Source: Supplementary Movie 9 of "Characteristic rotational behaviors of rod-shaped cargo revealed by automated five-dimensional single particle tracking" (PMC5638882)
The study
The authors coat gold nanorods (mostly 40 × 80 nm) with transferrin, add them to living A549 human lung cancer cells, and follow the position (x, y, z) and two orientation angles of single rods at the cell surface and inside the cell.

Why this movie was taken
It is an example of a rod on the cell surface at an early stage of binding. It is label-free parallax-DIC (differential interference contrast), in greyscale. A wedge prism splits the light, so the same field appears twice, as an upper and a lower half-plane image; each object shows once in each. The rod appears as a small bright, dark or half-bright/half-dark spot whose pattern depends on its orientation. The distance between its two images reports height, and automatic refocusing can keep the rod in focus. No clock, scale bar or marker is printed. Most recordings used 33 ms exposures; the frame interval of this file is not stated.

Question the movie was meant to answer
How, if at all, do the position and orientation of a single nanorod on the cell surface change over time?

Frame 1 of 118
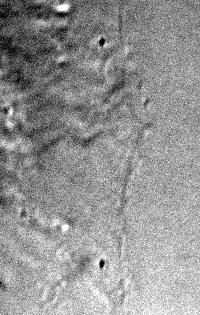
An A549 lung cancer cell has spread out on the coverslip. Its granular, organelle-rich body grades into a thin margin that ends at a faint edge line, with bare substrate beyond. Near that margin sits a single transferrin-coated gold nanorod, visible as one compact dark spot in each half-plane image. These two spots are the same particle.

In cells generally, transferrin binds its receptor on the plasma membrane, and clathrin-coated pits carry the complex inside to deliver iron. A rod carrying many transferrins could engage several receptors. With few tethers it should diffuse and rotate with the fluid membrane; more receptors, or links to the cortical actin and clathrin coat beneath, should progressively restrain it. The movie probes that early stage by asking whether position and orientation are free, restricted or locked.

At this moment the rod's images are almost wholly dark rather than half bright and half dark, so its long axis probably lies near one of the two DIC polarization directions. That is an instantaneous orientation, and one frame cannot show whether it is held. Nor does the image prove attachment: the background places the rod on the surface, while receptor binding is inferred from its transferrin coat.

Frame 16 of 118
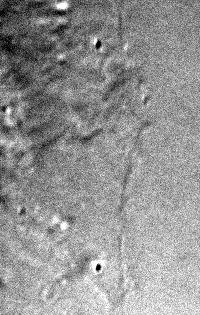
The rod is creeping sideways over the cell surface while holding a steady, probably tilted orientation, so it is loosely held rather than locked or free. It barely moves at first, then between about frames 7 and 13 slides inward from the margin and along it by roughly half to one spot width, and slows at the end. Neighbouring cell features shift slightly the opposite way along the margin, so stage drift cannot explain this, and the margin itself does not visibly retract.

Both rod images keep a strong dark core and never turn wholly bright. From frame 2, however, a bright ring surrounds the core in one image and a bright flank borders it in the other, and both persist. In the authors' calibration movie a stationary rod giving a dark spot shows no such ring as the focus is swept, so the long axis probably tips out of plane, although larger defocus is not excluded. The contrast saturates, so small wobbles would be hidden. The spacing between the two images hardly changes, so there is no clear change in height.

Probably a few transferrin–receptor links let the rod drift with the membrane while hindering rotation. Cortical actin flow could also carry it inward, but so short a path cannot distinguish that from diffusion.

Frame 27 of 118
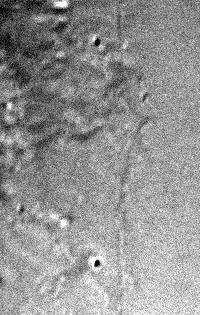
The rod stays held to its patch of membrane but appears to rock within its tethers. It moves a fraction of a spot width along the margin, but nearby granules and the cell edge shift the same way by a similar amount, so most of this motion is shared. Whole-field drift or movement of the cell could cause it; the bare substrate offers no landmark to tell them apart. Relative to its surroundings, the rod has almost stopped, continuing the earlier slowdown.

Around frame 23 the bright flank briefly grows and the dark core narrows in one image, while the other core shrinks. Mostly dark patterns then return. Nearby granules keep their contrast, so a short tilt is more likely than refocusing, although one sampled excursion is weak evidence. The two images end slightly closer together, hinting at a small height change that altered spot shape could mimic.

Flexible transferrin–receptor links would probably allow such restricted wobble; no entry into the cell is evident.

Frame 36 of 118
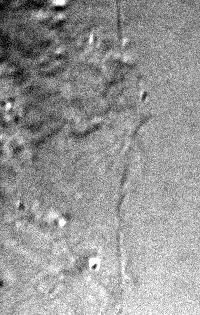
The rod breaks out of its held orientation and reorients strongly while staying in nearly the same membrane patch. It remains dark through frame 29, shows mixed contrast at 30 and is largely bright in both images by 31, so its long axis probably swung toward the other polarization direction. By frame 33 one image is bright while the other has almost vanished, suggesting out-of-plane tilt; by 36 a small dark core has returned in that second image. Nearby granules keep their polarity, so focus alone cannot explain the reversal.

The rod's images shift slightly inward, but changing spot shape and a smaller shared shift obscure true displacement. Their spacing widens, yet cell features separate too, so rod-specific height gain is unproven.

The earlier picture of hindered rotation held only temporarily. Probably few, flexible transferrin–receptor links remain, or one released and let the rod pivot; active membrane or actin motion could also turn it. Nothing shows internalization or detachment.

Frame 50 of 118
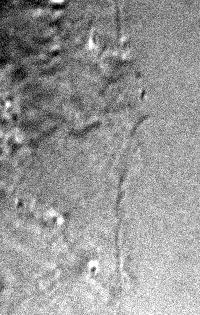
The rod stays bound near its membrane patch, but its orientation keeps wandering instead of returning to the original, mostly dark state. The dark core in one image is largely lost by frame 38, and both images are mainly bright through frames 41–48. By frame 50 dark contrast has returned beside or within the bright spots. The rod has therefore settled for a time around a new orientation, then tilted again. The cell margin and nearby features soften around frames 41–43, so contrast there is less reliable, but the rod remains bright once they sharpen.

The rod hardly moves until frame 48, then steps by roughly one spot width along the margin by frame 50. Both images step the same way while neighbouring granules barely move, so this is a real displacement of the rod, although its changing pattern blurs the exact size. The spacing between the images gives no clear evidence of a net height change.

Probably a few flexible transferrin–receptor tethers limit translation while allowing the rod to pivot between loosely favoured orientations. The sudden step could be a membrane or cortical actin fluctuation, or a tether letting go and rebinding nearby.

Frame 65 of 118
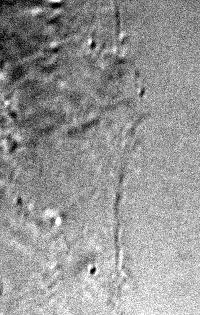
The rod now turns vigorously while staying on the same small patch of membrane, so the cell surface restrains its position far more than its orientation. Its pattern changes at almost every frame. Both images are bright at frame 58, one is strongly dark at 59 and both are bright again at 60. One image fades at 61 and 63 but shines at 62 and 64, and by 65 it is half bright, half dark while the other is mainly dark. At 57 the two images disagree, one largely bright and the other dark, which suggests substantial out-of-plane tilt. Neighbouring granules keep their polarity, so focus changes alone cannot explain this.

The rod moves only a fraction of a spot width. Its images end somewhat farther apart, but their pattern has changed and the whole cell sharpens abruptly at frame 51, so this cannot be read as a height change; nothing shows entry.

This weakens my suggestion of loosely favoured orientations: reversals between successive frames mean that rotation probably outpaces the sampling. Most likely one or a few flexible transferrin–receptor links act as a pivot, with thermal motion turning the rod. Slow translation probably reflects receptor drag or confinement by cortical actin or a coated pit, none of which is visible here.

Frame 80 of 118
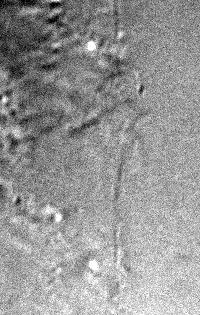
The rod still swings freely on a nearly fixed spot, now flipping between orientation extremes. Both images are weakly bright at frame 67 and bright at 68, disagree at 69, are dark at 70, bright at 74–76, dark at 77 and bright again at 80. The reversals at 73–74, 76–77 and 79–80 each take a single frame interval, so the long axis probably turns from near one polarization direction to near the other at least that fast, while cell granules keep their polarity. The strong, matching contrast in many late frames suggests that the rod often lies flatter than when its images disagreed, though sampling could miss tilts.

Its sideways position barely changes, supporting a flexible transferrin–receptor pivot. After frame 73 its two images draw together by a spot width or more, even comparing dark with dark and bright with bright. The whole cell loses sharpness over the same frames and is softest at 80, and a focus change alone alters the spacing of a stationary rod, so this probably reports refocusing rather than the rod rising or sinking. A small membrane undulation could hide beneath it. The continued turning argues against a tightly wrapped rod, and entry is not shown.

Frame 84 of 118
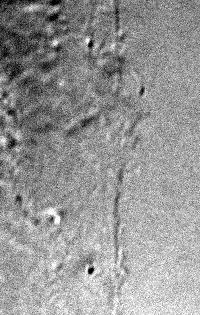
The rod turns through intermediate orientations without leaving its membrane patch, so in this stretch its rotation is slow enough to follow from frame to frame. Both images are bright at frame 80. One then gains a dark core at 81, fades almost completely by 83 and is strongly dark at 84. The other stays bright through 82, shows a small dark edge at 83 and is half bright, half dark at 84. Their disagreement suggests the long axis tilts out of plane while swinging away from the bright orientation, ending its flatter spell. My suggestion that rotation outpaces sampling therefore does not seem to hold for this turn, although a few fast turns could by chance look this orderly.

The rod barely moves sideways, as expected if a flexible transferrin–receptor link resists translation more than turning. Drag from the membrane or a second, transient tether probably slows the swing. The images spread apart again, undoing the earlier approach while the cell regains its sharpness. That pairing points to refocusing rather than to a height change of the rod, and nothing indicates wrapping or entry.

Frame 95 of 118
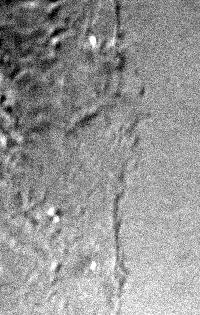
The rod keeps reorienting rapidly while its attachment point creeps about half a spot width outward toward the cell margin. Both images share this step, including when dark is compared with dark, while the margin and the neighbouring mark stay put, so it is neither stage drift nor only changing spot shape. The attachment is therefore slowly mobile, as a rod on a few receptors diffusing in the membrane would be; a brief local membrane or cortical push could do the same.

The rod's images disagree at frame 86, when one is bright and the other nearly gone, and again at 92, when one is bright and the other dark, suggesting out-of-plane tilt. Between these, both are dark at 87, bright at 88 and dark at 89–91, so the slower, followable turn did not last. Patterns are mixed at 93–94 and both images are bright at 95. One granule changes pattern near 95, hinting at a small focus step, but the margin stays equally sharp and focus changes do not reverse the contrast of a stationary rod in the authors' calibration, so that reversal is probably real.

The images' spacing fluctuates by up to about a spot width even between successive dark frames at 89–91, too erratically to read as height. Nothing shows progressive wrapping or entry.

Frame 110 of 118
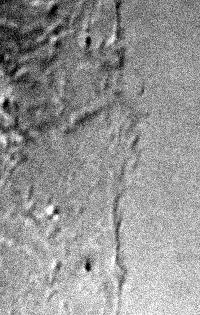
The rod leaves its bright orientation, swings to the dark one and lingers there, while its attachment point creeps inward by about one spot width. Both images stay bright from frame 95 to 100, with dark flanks growing from 97, so the turn starts slowly enough to follow. Between 100 and 101 both switch to dark. At 102–104 one image still carries a bright flank while the other is strongly dark, suggesting some out-of-plane tilt. Both are mainly dark in every frame from 101 to 110, the longest dark spell since the opening frames, although turns faster than a frame cannot be excluded. In one image the dark spot is now a broad oval without the bright ring of the opening frames, so the rod probably lies flatter than it did then.

The inward shift begins while both images are still bright and stops by about 105, while the margin stays put, so it belongs to the rod. It more than reverses the earlier outward creep, which fits wandering within a small membrane domain better than steady transport. Receptor tethers probably restrain this wandering, perhaps with cortical actin corralling the receptors; in other cells, actin fences transiently confine membrane proteins (PMC5500227). Image spacing ends nearly unchanged, giving no sign of entry.

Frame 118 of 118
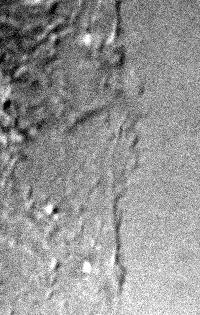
The rod ends the movie still able to pivot on a nearly fixed membrane patch, although it now spends most of its time near one orientation. The dark spell is broken at frames 111–112, when one image turns bright and the other almost vanishes, suggesting a brief out-of-plane swing. Both images are dark again at 113–114; one fades at 115 while the other stays dark, and at 116–117 both are dark. At 118 both are bright, so the long axis has probably turned toward the other polarization direction within a single frame interval. Neighbouring granules keep their polarity.

This quick return to dark suggests a favoured orientation, perhaps set by a second transient tether or by a clathrin coat beginning to gather beneath; neither is visible here. It is not a lock, as the last swing shows. The attachment point barely moves, and dark-state image spacing stays similar; the wider final spacing coincides with the pattern reversal, so height gain is unproven.

Overall, position wanders slowly while orientation changes fast and intermittently, as one or a few flexible transferrin–receptor links would allow. The longer dark spells near the end may be a first, reversible restraint on turning. Nothing shows immobilization, wrapping or entry.

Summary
A transferrin-coated rod binds transferrin receptors in the plasma membrane; in other work, clathrin-coated pits internalize such complexes. How freely the rod moves and turns should reflect how many links hold it and how receptors are confined.

Timing is in frames because the interval is unstated. The rod stays near the margin of a spread A549 cell throughout. From frames 1–16 it slides inward while keeping a steady dark core with a bright surround, as if held and somewhat tilted. It nearly stops by 27, after a brief possible tilt at 22–23. Between 29 and 31 it swings to a bright orientation, and at 48–50 it steps about one spot width along the margin. From 51 to 95 it turns at almost every frame, with only a few followable turns such as 80–84. It stays bright at 95–100, switches at 101 and is dark in 15 of the 17 frames to 117, then flips bright at 118. Meanwhile its position only wanders, outward by 95 and inward by about 105, ending about two spot widths farther from the margin than it began. Probably one or a few flexible receptor links act as a pivot. Neither detachment nor entry is evident.

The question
The movie answers partly. Position changes little and slowly: the rod slides inward (1–16), steps once along the margin (48–50), then creeps reversibly (84–105). Orientation changes far more, often and irregularly: dark core until 29, bright by 31 and at 40–49, then reversals between successive frames (73–74, 76–77, 79–80, 86–89, 100–101, 117–118). Disagreeing images at 57, 69, 86, 92 and 111 suggest out-of-plane tilt. So translation is restricted while rotation is active; turning slows near the end but does not lock. Height is unresolved: image spacing changes with pattern, and its largest change, at 73–84, follows the loss and recovery of focus of the whole cell. Exact angles and rates, small wobbles hidden by saturated contrast, and rotation faster than the sampling cannot be read.

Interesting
First, rotation loosens, then perhaps begins to tighten. Steady orientation until 29 gives way to turning at almost every frame by 51–95, then to long dark spells at 101–117. The changes are fairly certain, their causes a guess. A tether may have been lost early and another gained late. The authors' supplement describes mostly out-of-plane rotation to 5.1 s of their trace, read as weak membrane interaction, then correlated bright and dark changes to about 9.5 s, read as likely clathrin aggregation with rotation still permitted. In the later half here, bright and dark contrast do alternate more strictly, but no clathrin is labelled and seconds cannot be matched to frames. Labelled clathrin, or varied transferrin density across many rods, would test it.

Second, displacement inward grows away from the edge: least for the margin, more for granules, most for the rod. Weak cortical actin flow could carry them, but the rod does not share the granules' shift along the margin and reverses at times, so confidence is low. Tracking rods alongside labelled actin, with and without actin or myosin inhibitors, would test it.

Third, the margin beside the rod changes: a small dark-edged fold or bulge emerges from about 84–91 and is clear in both images by 118, with thin streaks nearby. The margin is about equally sharp across these frames, so refocusing alone is unlikely. It could be a ruffle or local edge remodelling; any link to the rod is unsupported. Membrane and actin labels, comparing margins with and without rods, would test it.

